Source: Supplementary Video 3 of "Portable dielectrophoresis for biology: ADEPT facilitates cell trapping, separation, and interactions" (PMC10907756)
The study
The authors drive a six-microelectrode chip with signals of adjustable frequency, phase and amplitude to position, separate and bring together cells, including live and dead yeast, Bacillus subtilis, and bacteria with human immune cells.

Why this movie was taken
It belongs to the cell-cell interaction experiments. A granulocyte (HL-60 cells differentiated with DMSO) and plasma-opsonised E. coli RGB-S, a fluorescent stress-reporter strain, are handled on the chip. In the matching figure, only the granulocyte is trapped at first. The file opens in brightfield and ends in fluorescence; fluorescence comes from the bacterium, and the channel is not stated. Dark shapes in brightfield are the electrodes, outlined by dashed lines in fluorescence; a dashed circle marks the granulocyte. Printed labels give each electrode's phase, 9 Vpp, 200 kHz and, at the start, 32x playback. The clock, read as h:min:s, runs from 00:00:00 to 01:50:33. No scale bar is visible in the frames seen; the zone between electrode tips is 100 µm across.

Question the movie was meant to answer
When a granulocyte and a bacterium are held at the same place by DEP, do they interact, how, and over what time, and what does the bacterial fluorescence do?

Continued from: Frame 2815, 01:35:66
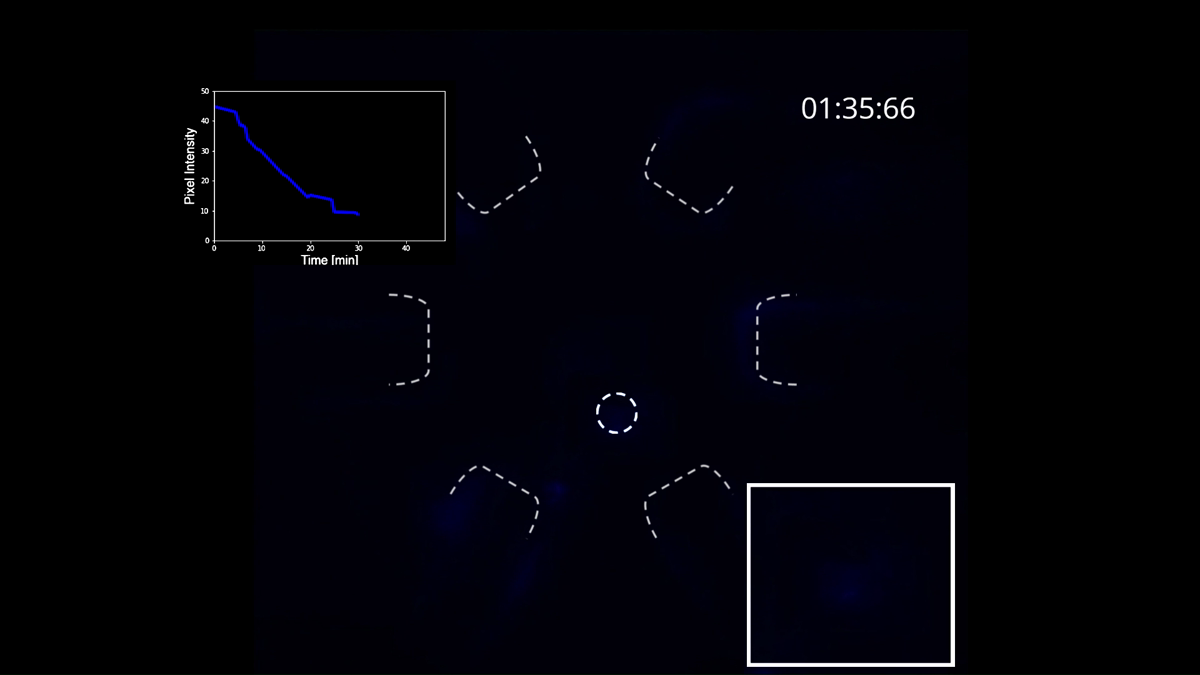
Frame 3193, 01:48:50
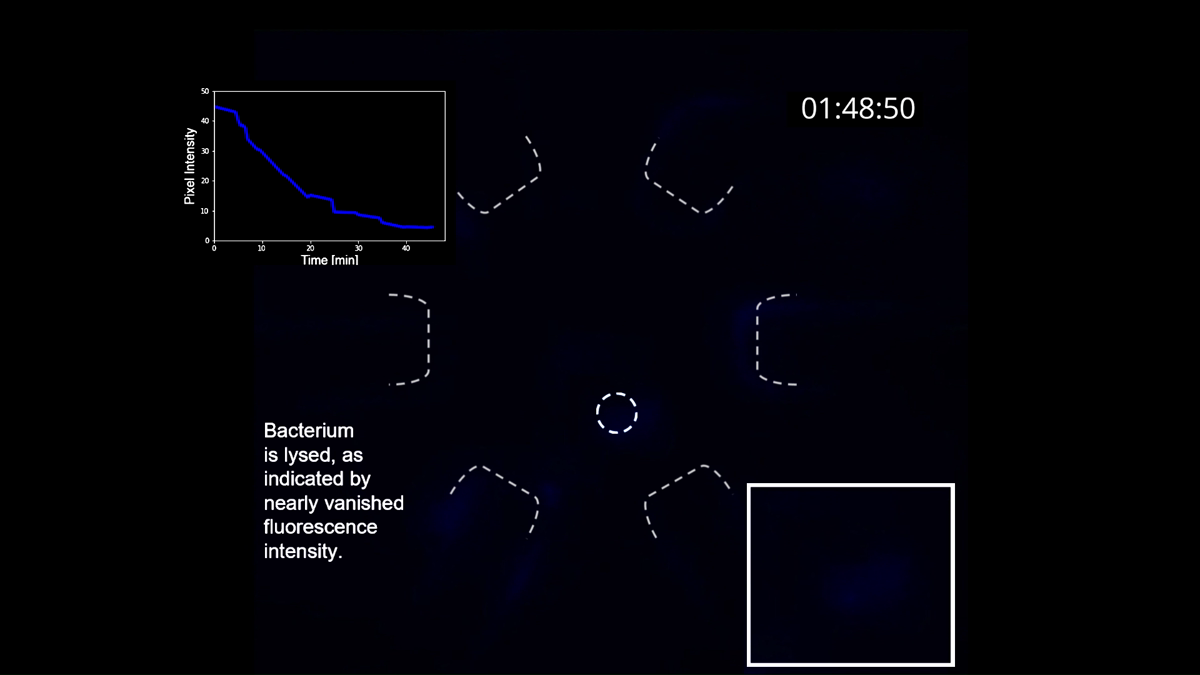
The *E. coli* has nearly lost its reporter signal in the authors' plot, as expected if the granulocyte is finishing its destruction in a phagosome. Plotted intensity slips from about 9 at 30 minutes to 7.5 by 34–35, steps down to about 6, then settles near 4.5 from roughly 40 to 45 minutes, about a tenth of the start.

The picture is less decisive. A broad, dim patch persists, and its brightest part keeps roughly two-fifths of the contrast it had when plotting began. That part lies at the lower rim, some 6–7 µm from where plotting began and within about 1 µm of the bacterium's place before its apparent uptake. The inward excursion has thus been almost completely reversed, so position alone no longer argues for a bacterium held deep in the cell. In the last view the glow widens past one side of the marked outline; focus drift or a moving cell would explain that more simply than protein escaping a phagosome.

The fluorescent bodies beside the lower electrode dim from 30 to about 36 minutes, then hold steady while the plotted signal keeps falling. The caption's lysis is plausible, but oxidation or acid in an unbroken bacterium, bleaching and defocus remain possible. No new stress induction is seen.

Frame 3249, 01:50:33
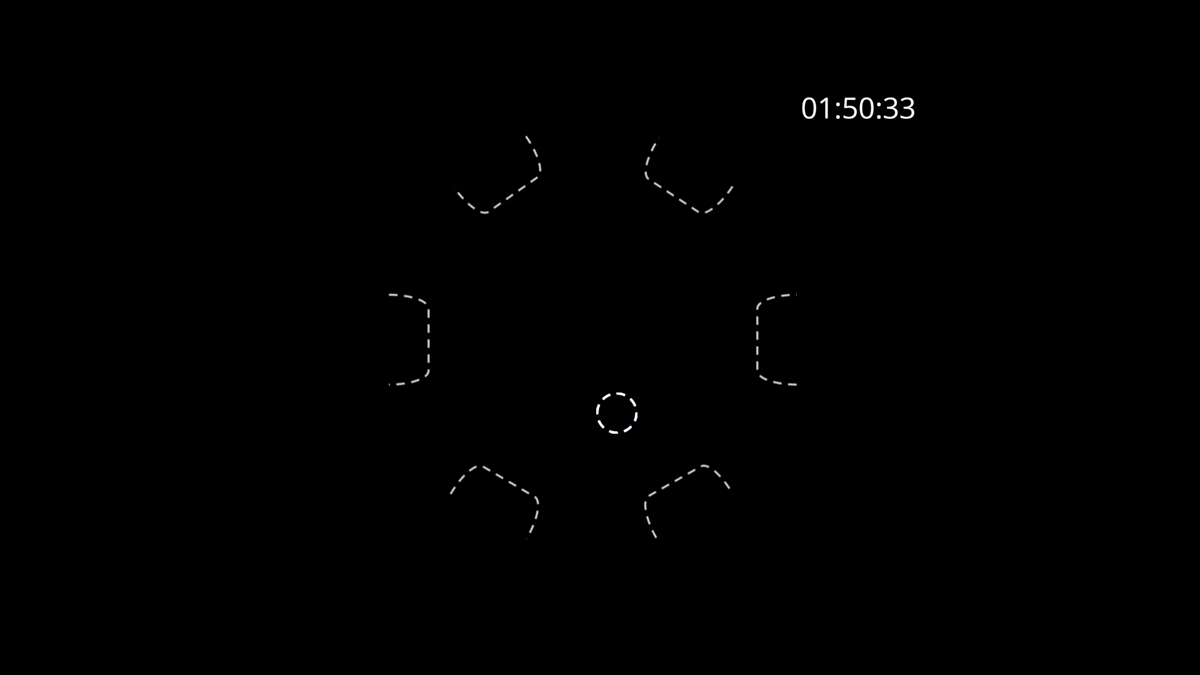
The recording gives no further view of the granulocyte or the *E. coli*. The bacterial signal, the whole-field glow and the plot all vanish together within half a second of clock time, leaving a blank, so this is the end of the footage and not a final burst of killing. The drawn circle does not show that the granulocyte is still there or alive.

The last real evidence is therefore a plotted reporter signal falling to about a tenth over some 45 minutes, with a smaller loss of contrast in the picture. Phagocytosis followed by oxidative or enzymatic attack remains plausible, and it is the authors' account, but the movie supports it less firmly than the captions suggest. The point's inward shift reversed, and the notch that filled probably belongs to footage taken near the opening view. Sealing, lysis and death were not seen directly, and bleaching, movement or focus loss may contribute. Nothing suggests net stress-reporter build-up.

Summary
DEP is used to hold a neutrophil-like granulocyte with an opsonised *E. coli*. Fc and complement receptors, known from other work, would then drive actin-based engulfment. The clock follows playback as min:s:hundredths.

The granulocyte starts round and unpolarised (00:00:00). At 00:25:26 bacterial fluorescence appears at its lower flank; at 00:44:33–00:47:10 the point lies just inside the lower rim, about 4 µm further round. The next brightfield clip shows a notch with a refractile body (00:48:73) that fills in about 2.5 s of clock time, and the cell stays round to 01:06:66. Its interior then matches the opening view, so this clip was probably recorded beside the opening, most simply before it. At 01:08:13 the fluorescence lies near the cell centre, about 7 µm from its last place.

The plotted signal then falls from about 45 to 23 by 14 minutes, 9 by 25–30 and 4.5 by 40–45. As it does, the spot blurs and returns almost to the lower rim. The final darkness (01:50:33) is the end of the footage.

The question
Partly answered. The bacterium stays with the granulocyte through every fluorescent view, and it projects near the cell centre at 01:08:13, which is compatible with phagocytosis. Uptake is not demonstrated. The notch and rounding probably precede the encounter, the inward shift reverses during the plotted decline, and a bacterium above or below the cell is not excluded. The caption at 00:43:33 reports engulfment, but no uptake step is visible there.

The clearest result is the loss of about 90% of the plotted bacterial signal over some 45 minutes (01:08:13–01:48:50). In the pictures the point keeps about two-fifths of its contrast, so the size of the loss is uncertain. Lysis, death and the cause of dimming remain unproven, and engulfment cannot be timed.

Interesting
1. The rounded cell at 01:06:66 has the same streak, dark spot and rim granule as at 00:00:00, and resembles later brightfield views progressively less. The clips are probably out of order. High confidence in the match, moderate in the order. Test with original time stamps or an unedited recording.

2. The bacterial point moves about 7 µm inward between views, then 6–7 µm back during the plotted decline. A mobile phagosome, a turning cell or a bacterium sliding on the surface could do this. High confidence in the movement, low in its cause. Test with z-stacks, labelled membrane and actin, and an outside-only bacterial stain.

3. The signal shows no net rise and falls in plateaus and drops. Another elongated fluorescent body appears near a lower electrode at about 19–21 plotted minutes and stays detectable. Oxidative attack could explain the loss, as could defocus or bleaching. Moderate confidence in the pattern, low in its meaning. Test with every reporter channel beside a constitutive protein, free bacteria under identical light, and an NADPH oxidase inhibitor.

